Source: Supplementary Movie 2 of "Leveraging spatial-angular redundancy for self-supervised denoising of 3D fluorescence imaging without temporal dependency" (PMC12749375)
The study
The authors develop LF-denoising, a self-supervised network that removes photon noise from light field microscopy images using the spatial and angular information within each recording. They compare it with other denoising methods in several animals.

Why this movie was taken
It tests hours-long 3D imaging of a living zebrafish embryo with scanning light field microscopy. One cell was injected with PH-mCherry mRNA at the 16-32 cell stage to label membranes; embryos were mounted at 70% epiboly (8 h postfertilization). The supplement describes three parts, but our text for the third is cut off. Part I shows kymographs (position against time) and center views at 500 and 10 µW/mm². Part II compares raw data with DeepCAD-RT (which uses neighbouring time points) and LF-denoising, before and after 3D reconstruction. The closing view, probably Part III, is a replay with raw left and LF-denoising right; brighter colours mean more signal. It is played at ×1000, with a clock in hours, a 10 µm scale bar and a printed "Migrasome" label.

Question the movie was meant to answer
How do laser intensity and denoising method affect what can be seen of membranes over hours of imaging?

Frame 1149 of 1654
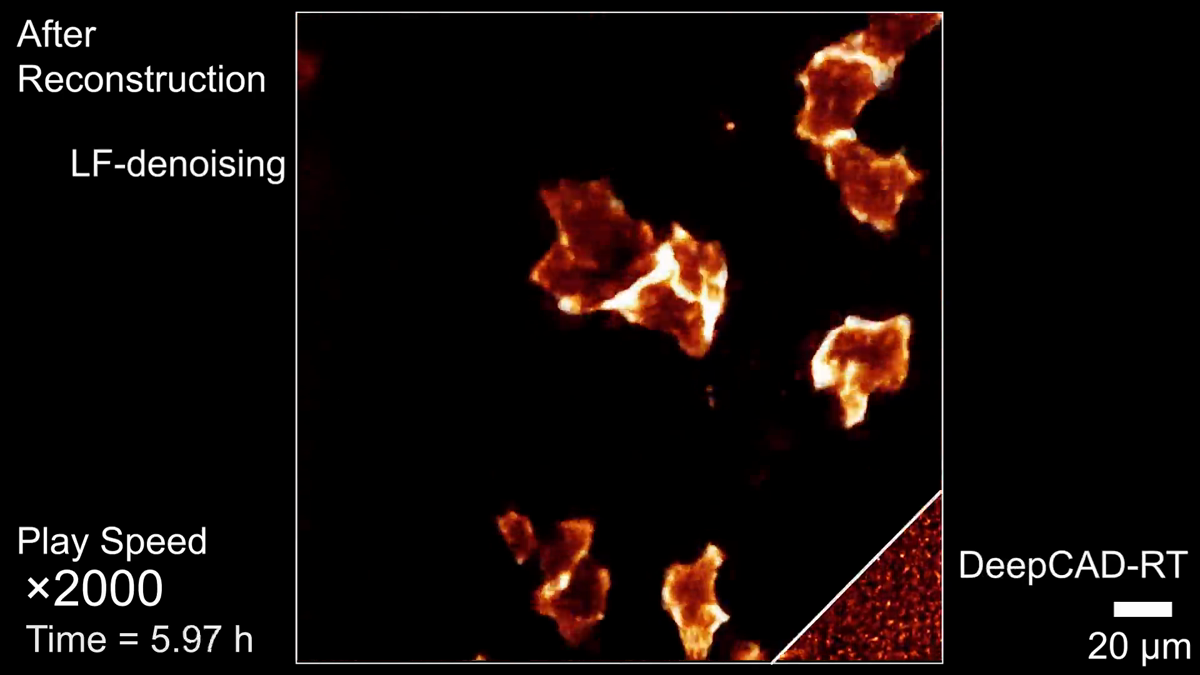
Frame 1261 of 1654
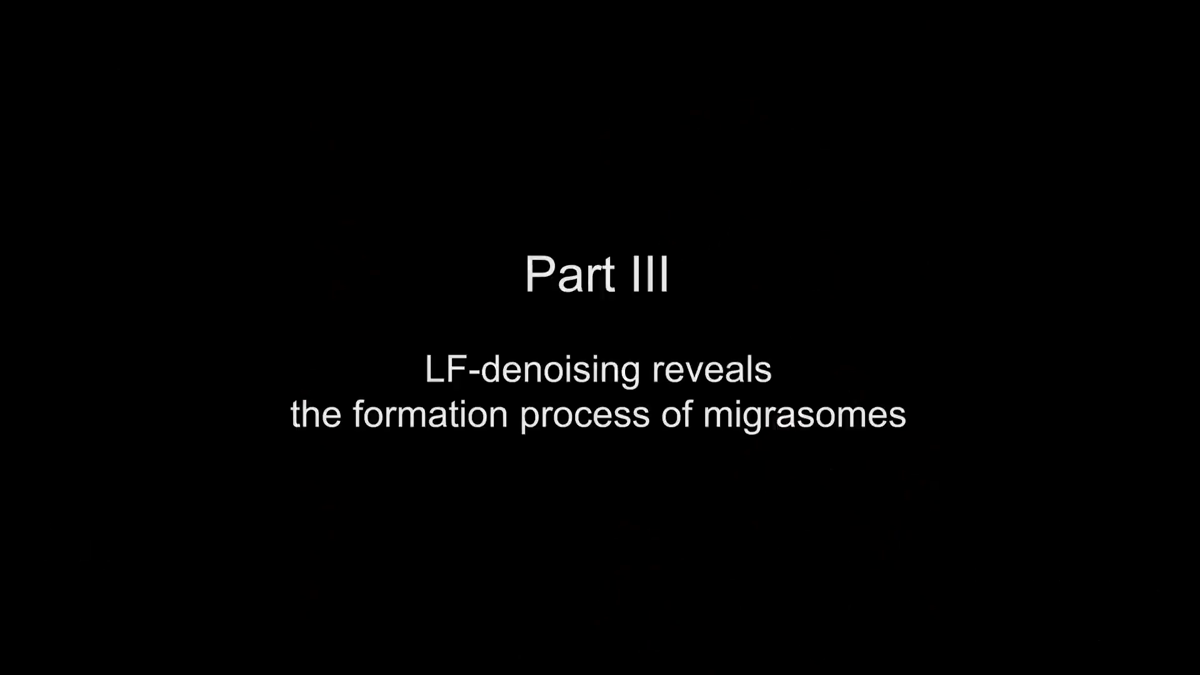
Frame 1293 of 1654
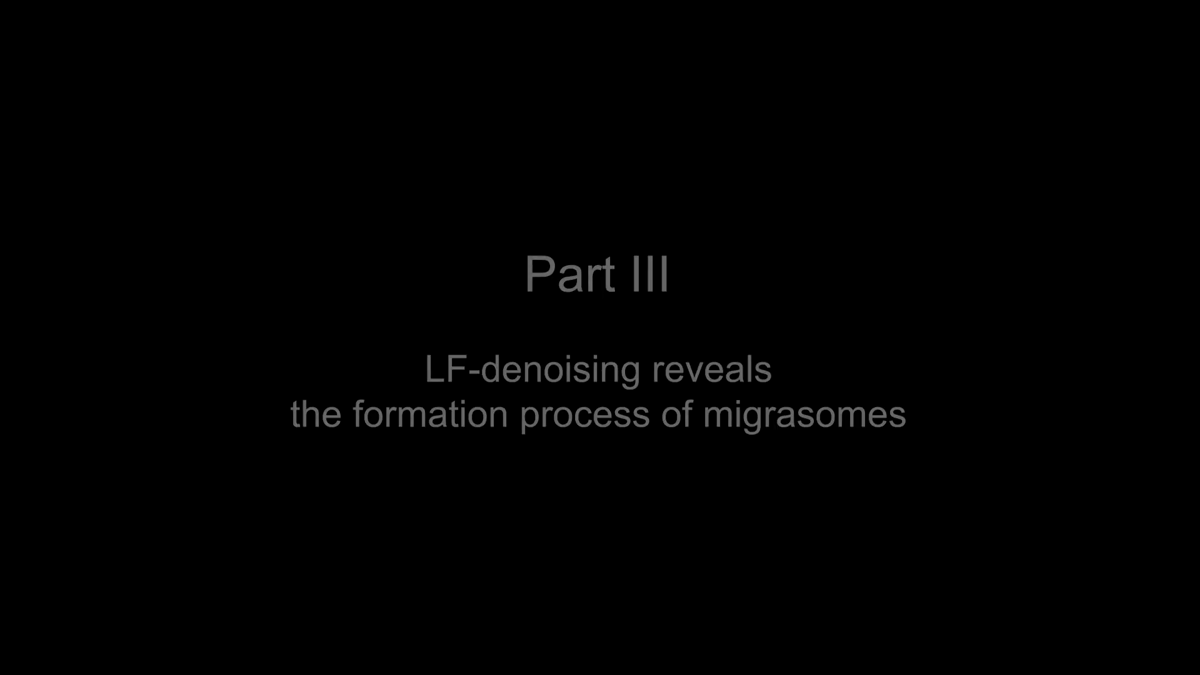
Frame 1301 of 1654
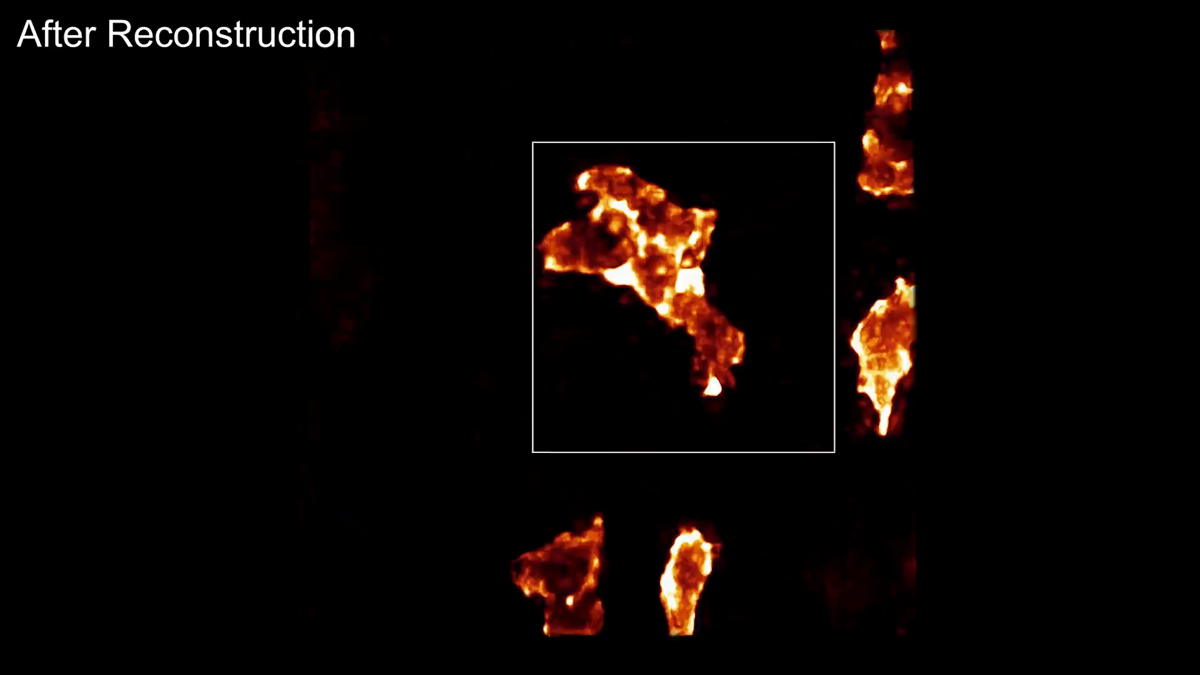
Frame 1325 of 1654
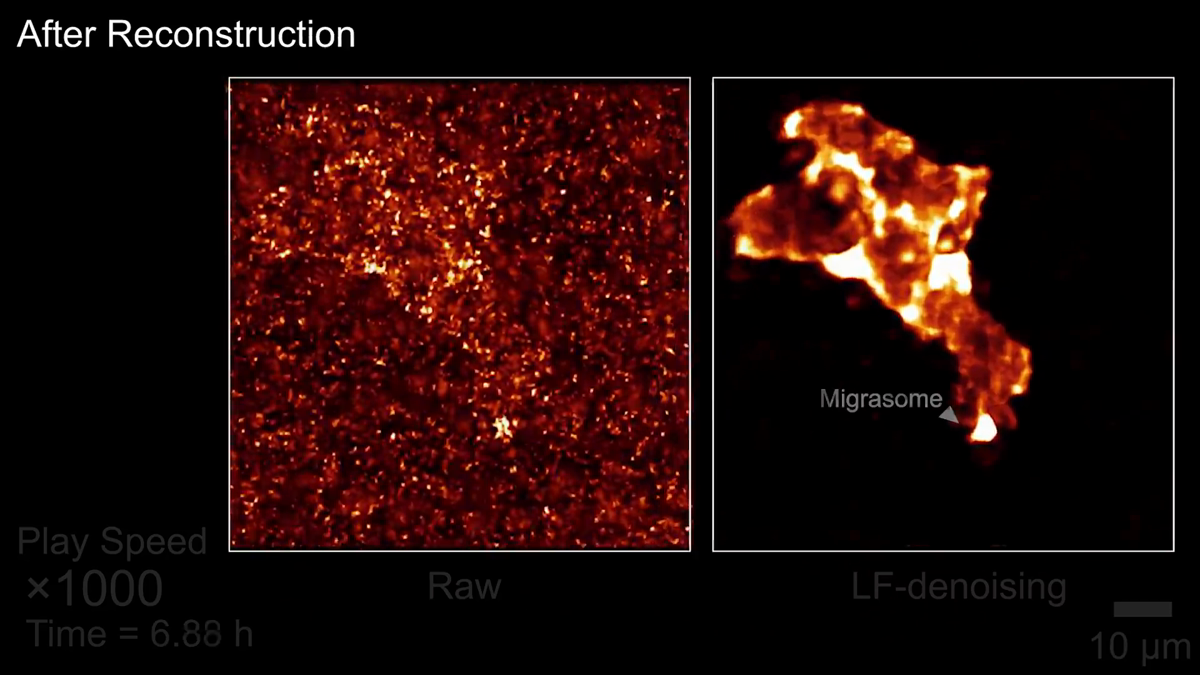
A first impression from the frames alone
The arm that leaves the vesicle may be a repeatedly extended and retracted process, not the rear of a cell in steady migration. The group shows a lower arm at 3.20 h and a long one, roughly 40 µm, at 4.40 h. It is more compact at 5.53-5.97 h, has an outlying arm again by 6.72 h, and withdraws that arm after about 7.4 h. The knob therefore sits on an arm that lengthened outward only about an hour earlier. Migrasomes are usually described on fibres left behind by an advancing cell. An arm that probes outward, sticks at its tip and is pulled back would leave membrane by a different history, closer to a failed protrusion. That the arms belong to the same cell is inferred, and movement in depth could mimic extension.

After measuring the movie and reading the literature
Cell reaches out before dropping a vesicle
In one event in a zebrafish embryo, the part of a cell cluster that later dropped a small membrane blob had drawn in and then pushed outward by about 25 micrometres in the preceding hour; it was mostly about as wide as a cell, and it withdrew partly because the whole cluster moved away and partly by pulling in.

The question is whether the knob labelled 'Migrasome' was left by the rear of a steadily migrating cell or by a protrusion that reached out and failed. Only one event can be judged: of three deposits in the movie, the other two have histories cut by the frame edge. No nuclear marker exists, so whether a cell body reversed is untested.

The shape history is real. The lower end of the cluster is far out at 2.3-4.4 h, drawn in by 5.83 h, and pushed outward again by about 25 um by 7.1 h. Meanwhile the cluster centroid hardly moves in y, so drift does not explain the run. Raw pixels under the denoised arm are about twice background from 6.9 h; earlier there is no raw panel beside it.

'Arm' is misleading. At 4.4 h a narrow neck carries a lobe 26-32 um wide that becomes a dark-centred cell joined to the group. By 5.5-5.7 h there are two compartments. The later lobe is also mostly cell-width while it extends, and thins to a fibre only after about 7.1 h. Whether early and late lobes are the same cell cannot be told.

The withdrawal gave a mixed answer. Between 6.95 and 8.23 h the lower edge retreats 48 um: the group moves 26 um and the lobe shortens by the other 22 um. Thus the reader's pulled-back process accounts for about half. The group and its one unclipped neighbour also move together, and the knob itself drifts right, so shared tissue movement is not excluded. I had first read the withdrawal as mostly group displacement; the test did not support that.

What survives is narrow: in this one event the future trailing edge had been advancing within the previous hour, and a bright spot sat at its tip while it advanced, continuous with the later knob. Display near saturation prevents saying when a vesicle formed.

The source paper shows the compact (5.54 h) and extended (7.05 h) states in Fig. 4c without comment; Supplementary Fig. 10, cited alongside, is a resolution target. The idea is anticipated: retraction fibres can arise from retracted lamellipodia or filopodia, and migrasome sites can be founded at the leading edge. A near-identical preparation already showed migrasomes forming 'in different ways'. I score it as one uncontrolled new example of a known kind, most likely a lobe that spread and then became a trailing side.

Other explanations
(a) A probing process alone extends, sticks at its tip and is pulled back (reader's reading). For: outward extension just before; bright tip during extension; about half of the withdrawal (22 of 48 um) is shortening relative to the group; after the fibre breaks the group adds only about 10 um. Against: the lobe is cell-wide while extending; the group also leaves by 26 um. About 0.22. (b) Different cells in turn supply the lower lobe (rearrangement or division). For: two compartments at 5.5-5.7 h; the 4.4 h distal lobe becomes a whole cell. Not excluded for the early versus late arms. As sole account about 0.15. (c) Depth movement, shared tissue movement or display/denoising artefact. For: projection video; neighbours share the later motion; no raw panel for the outward run. Against: continuous tip track, raw signal from 6.9 h. About 0.08. (d) The knob is an older deposit touched by the arm: a faint separate spot lies below the lobe at 5.53-6.28 h, (709,372) to (709,407). It is gone by 6.35 h while the bright tip is already in the arm about 57 px above it; unlikely, but the spot's position is close to where the tip later stops.

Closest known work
Nearest: PMC12240845 (SeReNet; opened passages): near-identical preparation (PH-EGFP mRNA, ~16-cell stage, 70% epiboly, sLFM), two migrasomes formed from an embryonic cell 'in different ways'; its figure was not viewed and the passages give no prior protrusion history. PMC11473597 (opened passages): migrasomes from zebrafish mesendoderm; straighter, faster movement gives more migrasomes; SMS2 foci form at the leading edge, stay anchored and become migrasome sites. Here the bright tip advances with the lobe instead. PMC11081009 (opened passages): retraction fibres arise from the trailing edge or from retracted lamellipodia or filopodia, so the proposed alternative is already stated. PMC11994454 (opened passages): immune-cell migrasomes and elongating retraction fibres, other tissue. PMC11871229 (opened passages): zebrafish mesoderm protrusion dynamics, changes of minutes and microns. PMC10585809 (abstract start only): filopodial tip vesicles in macrophages. Left as new: one time course, in an embryo, of an outward run by the very lobe that then leaves the knob.

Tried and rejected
My first reading, that most of the withdrawal is whole-group displacement, was rejected after the thick-part test: it is about half. Group area and length in the DeepCAD part (81-101 um) cannot separate arm from body. First centroid track fragmented and was replaced. First knob track was limited to y>=350 and replaced by a tip-bound track; the knob column in a check before 6.43 h has the same limit and is unused. In a check the thick-part filter picks up the knob from about 6.8 to 7.33 h, and the 7.40 h value jumps to another lobe; both unused except that the 6.95 h bottom (400 px) is the tip itself. Threshold breaks make the 7.33 and 7.55 h tip values in a check unusable. Neighbour motion before 7.33 h is clipped. Late arm rows in a check may include other cells.

